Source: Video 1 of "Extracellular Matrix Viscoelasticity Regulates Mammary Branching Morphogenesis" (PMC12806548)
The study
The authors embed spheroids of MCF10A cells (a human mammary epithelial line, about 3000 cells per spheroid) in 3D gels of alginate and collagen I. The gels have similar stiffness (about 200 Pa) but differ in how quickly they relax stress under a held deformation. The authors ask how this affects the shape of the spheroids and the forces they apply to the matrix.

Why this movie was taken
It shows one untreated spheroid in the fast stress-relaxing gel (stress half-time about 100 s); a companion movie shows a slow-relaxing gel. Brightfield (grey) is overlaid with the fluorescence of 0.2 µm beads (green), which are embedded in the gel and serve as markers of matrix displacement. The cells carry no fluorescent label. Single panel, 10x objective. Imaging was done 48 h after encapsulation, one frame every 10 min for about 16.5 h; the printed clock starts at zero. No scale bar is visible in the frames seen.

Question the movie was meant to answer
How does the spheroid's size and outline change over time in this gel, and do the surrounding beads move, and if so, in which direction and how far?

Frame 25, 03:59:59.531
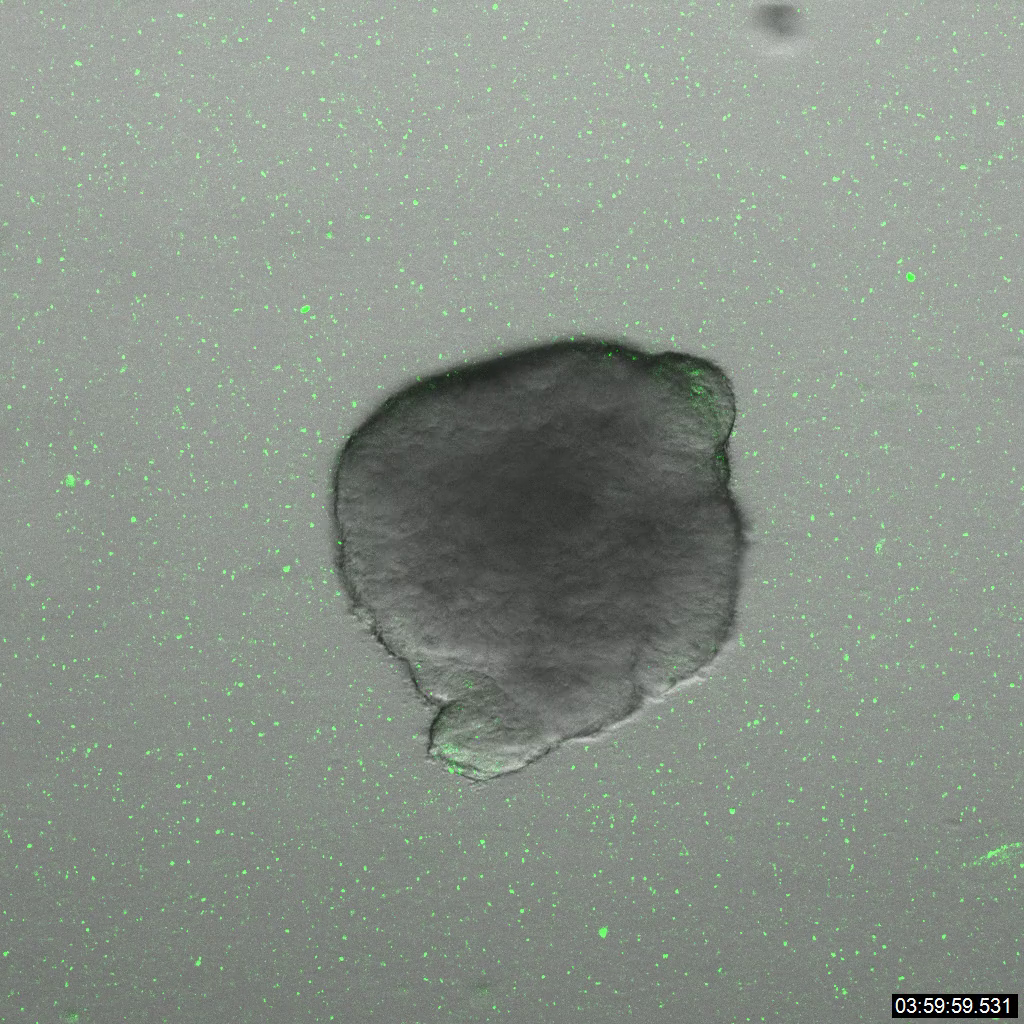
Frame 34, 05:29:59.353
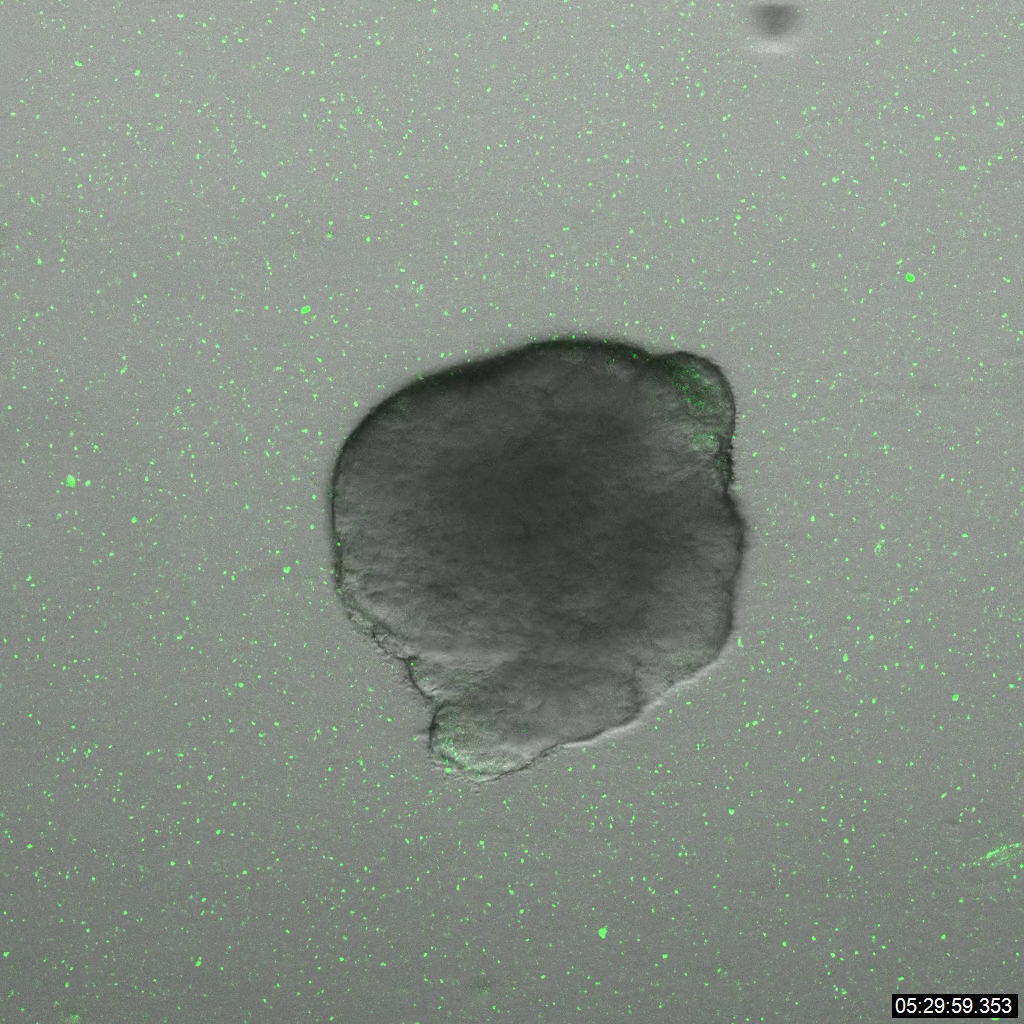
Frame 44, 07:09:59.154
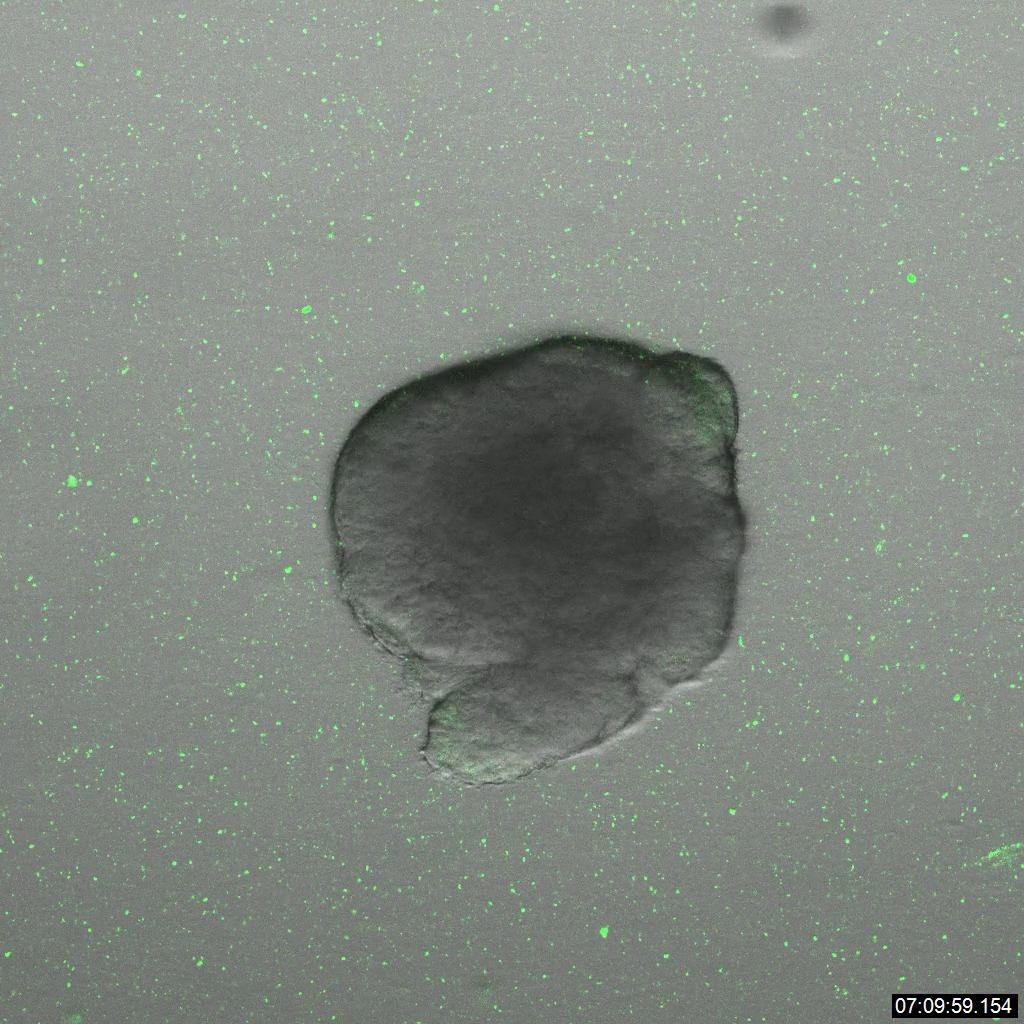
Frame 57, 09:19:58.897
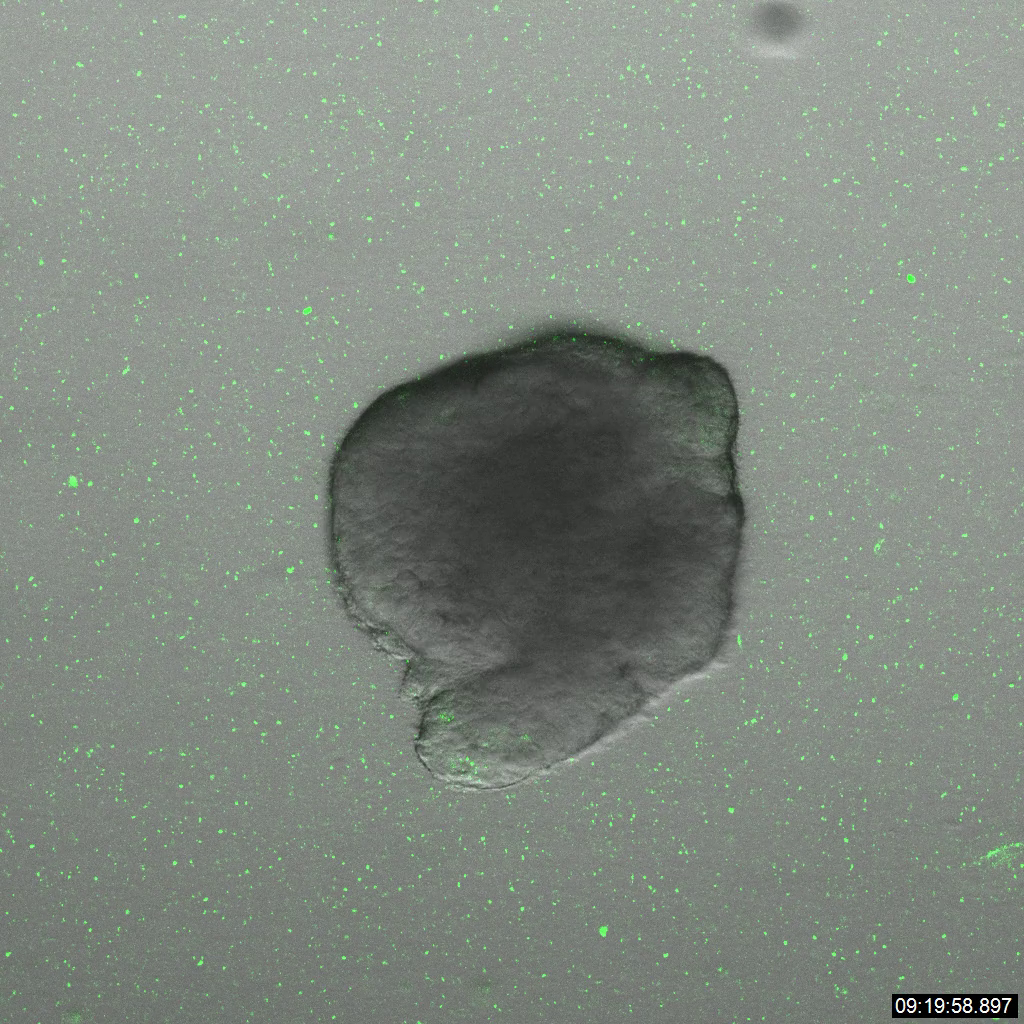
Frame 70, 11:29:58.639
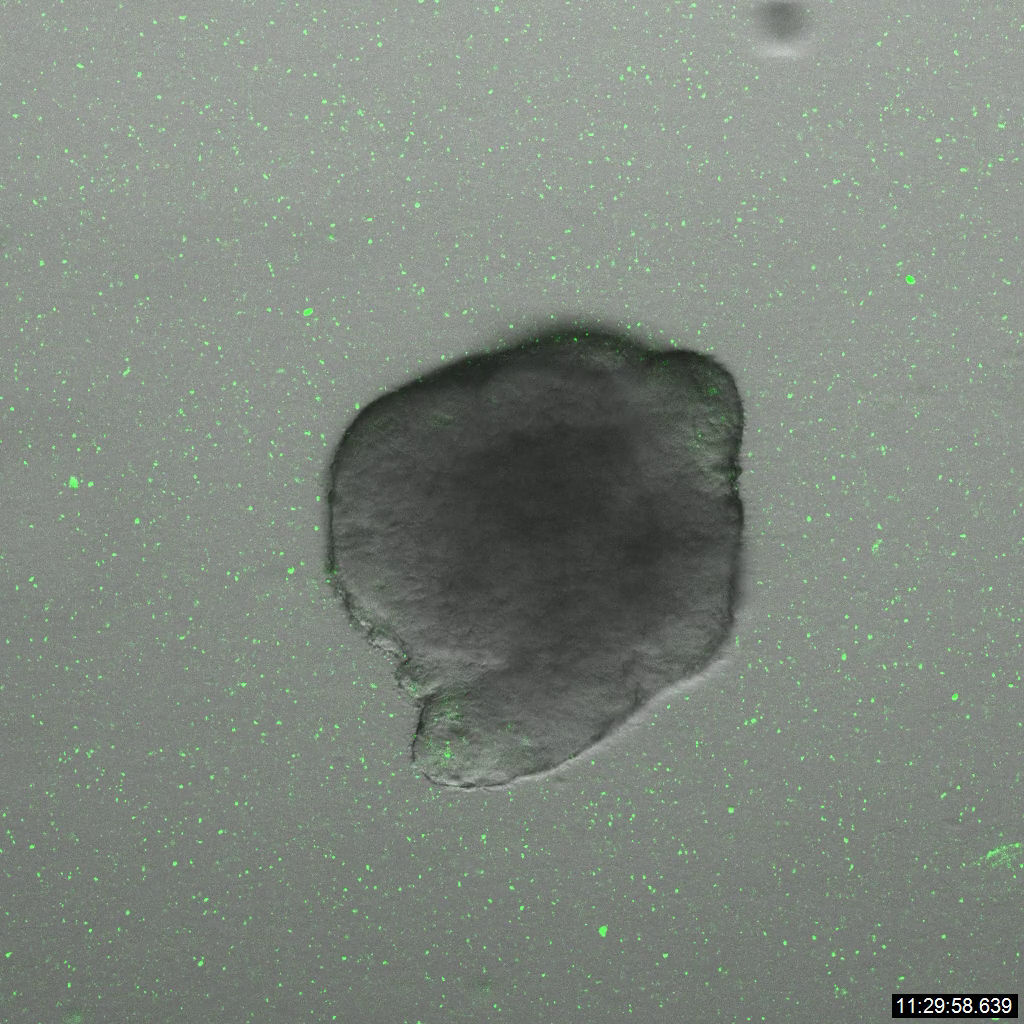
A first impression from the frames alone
Tissue edge and matrix move toward each other, which a pushing spheroid cannot explain and which raises a volume-balance problem. Seen: in the contact sheets the notch-side flank advances onto nearby beads without driving them outward. The notes' tracking adds a cumulative inward creep of about 1.3% of spheroid width near the tissue, with no outward displacement on any side. The creep is below contact-sheet resolution, so it rests on the notes. Established: a hydrated gel deforms at nearly constant volume unless water leaves it, and an expanding inclusion should push it outward. Inference: if tissue volume really grows, the gel in the closing gap must be compacted by water loss, escape above or below the plane, or be infiltrated or engulfed by advancing cells. Cells may pull themselves outward on collagen while reeling it in. Bead motion alone would then miss the expansion, and advance and traction would be parts of the same process.

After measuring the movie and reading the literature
A growing spheroid draws its gel inward
In this one movie of a breast-cell ball in a fast-relaxing gel, the ball's outline grows while all 628 marker beads that could be followed move toward it, the opposite of the outward pushing for which the paper cites the movie.

What cannot be tested comes first: there is one fast-gel spheroid, in one plane, without inhibitor, fixed-spheroid or cell-free control, so the cause of the motion and the three-dimensional volume are inferred.

What is seen is clear. Between about frames 27 and 98 the outline grew 11.8%, or 8.7% without a defocused lobe at the top. All 628 beads that could be followed moved toward the spheroid, and 624-628 did so whichever drift reference or centre was used. Without any reference, all 1,727 pairs of beads on opposite sides came closer, by 9 to 13 px, while the tissue between them widened. A second method agreed and recovered planted fields of both signs. At the left and bottom, edge and beads visibly converge.

Three measurements cut against the simplest version. The edge did not advance in 3 of 12 sectors, and there the beads came in most. The beads were almost still for about six hours while the outline already grew; creep began at about frames 38-50. And bead density at the edge did not clearly rise.

The motion falls off from the spheroid with no uniform-shrinkage component, which favours pull by the cells on collagen. The paper's own result that blocking myosin II enlarges fast-gel spheroids by 78% fits, but is a day-7 area. Tissue shifting leftward, neighbours outside the field, or pushing that partly cancels pull may add to the asymmetry.

The volume-balance puzzle is weaker than proposed, because water can leave such a gel over hours. Compaction, engulfment and escape out of plane remain open.

In the slow-gel movie, beads ahead of three branch ends move toward the tips (82 of 86) while beads beside the body move outward (39 of 43). So convergence recurs at tips, and the tracker detects outward motion where it exists.

The source paper cites Video S1 for isotropic pushing. Its Fig. 4A shows another spheroid, with arrows pointing away, and no other figure opened shows inward motion in this gel. One spheroid cannot overturn its averages, but the cited movie does not support the sentence.

The behaviour is known in kind: expanding drug-treated glioblastoma spheroids with inward-moving collagen, discussed as the same incompatibility, and pulling spheroids and mammary organoids. What is new is the setting, the delay and the mismatch with the paper. The best next test is 3D bead tracking with blebbistatin and a fixed spheroid.

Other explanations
(1) Stage drift or poor reference: excluded; 1,727/1,727 opposite-side pairs shorten and the count survives five references. (2) Magnification change or uniform gel shrinkage: about 3%; linear term near zero. (3) Focus drift: makes the 40 px top advance unreliable and may inflate area; unlikely to move individual beads hundreds of px away, about 3%. (4) Pull from unseen neighbours or late contraction of the gel: could explain the delayed onset and the stronger lower-right motion; contributing, 15%. (5) Leftward translation of the tissue plus isotropic pull: a dipole term improves rms only from 1.09 to 0.97 but fits the asymmetry; likely a component. Pushing that partly cancels pull on the advancing sides predicts the same and cannot be separated. (6) Outline growing by spreading or shape change without volume growth: not excluded in one plane. (7) Compaction versus engulfment: undecided. Bead density outside the moving edge shows no clear rise (6-20 px: 18.8 -> 14.5 per 1e4 px2; 20-40 px: 17.8 -> 20.6; far field 16.6 -> 14.6), against a strong pile-up; of 12 edge-side tracks, several end inside the later outline, but that outline lies up to about 10 px outside the dark edge and is a projection, so this is not engulfment shown.

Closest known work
Nearest: PMC11069407 (opened). Drug-treated (YU252) glioblastoma spheroids in collagen expand while the collagen moves inward; the authors name the 'seeming incompatibility' and explain it with cell-matrix interaction in a poroelastic gel, reporting bead accumulation at the surface. Same: outward tissue, inward gel, same puzzle. Differs: tumour cells, drug, collagen alone, about 7 h; and I found no clear bead accumulation. Others opened: PMC7192581, tumour spheroids in collagen always pull inward, outward fields from growth never seen; PMC11078555, MCF-10A spheroids displace collagen while staying compact; PMC8115695, mammary organoid branches elongate while beads are pulled toward them. Left as new: the same combination in one untreated MCF10A spheroid in a fast-relaxing alginate-collagen gel, with a delayed onset, in a movie published as pushing.

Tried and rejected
A dark-threshold outline missed the bright lower lobe and was replaced. A first PIV script failed on a library argument and was rewritten. Bead pile-up and edge-crossing tests were inconclusive, counts 30-71 near the edge. Uniform shrinkage and drift models were fitted and rejected. A brightness jump at frame 24->25 brings no displacement jump (-0.08 px). Radial bins over the whole of movie 2 mix tips and flanks and were replaced by separate regions. One bead with -18 px at 240 deg is an outlier, possibly a mislink, and does not affect the medians. Stage drift as the origin of the negative curve in Fig. 4C could not be tested.

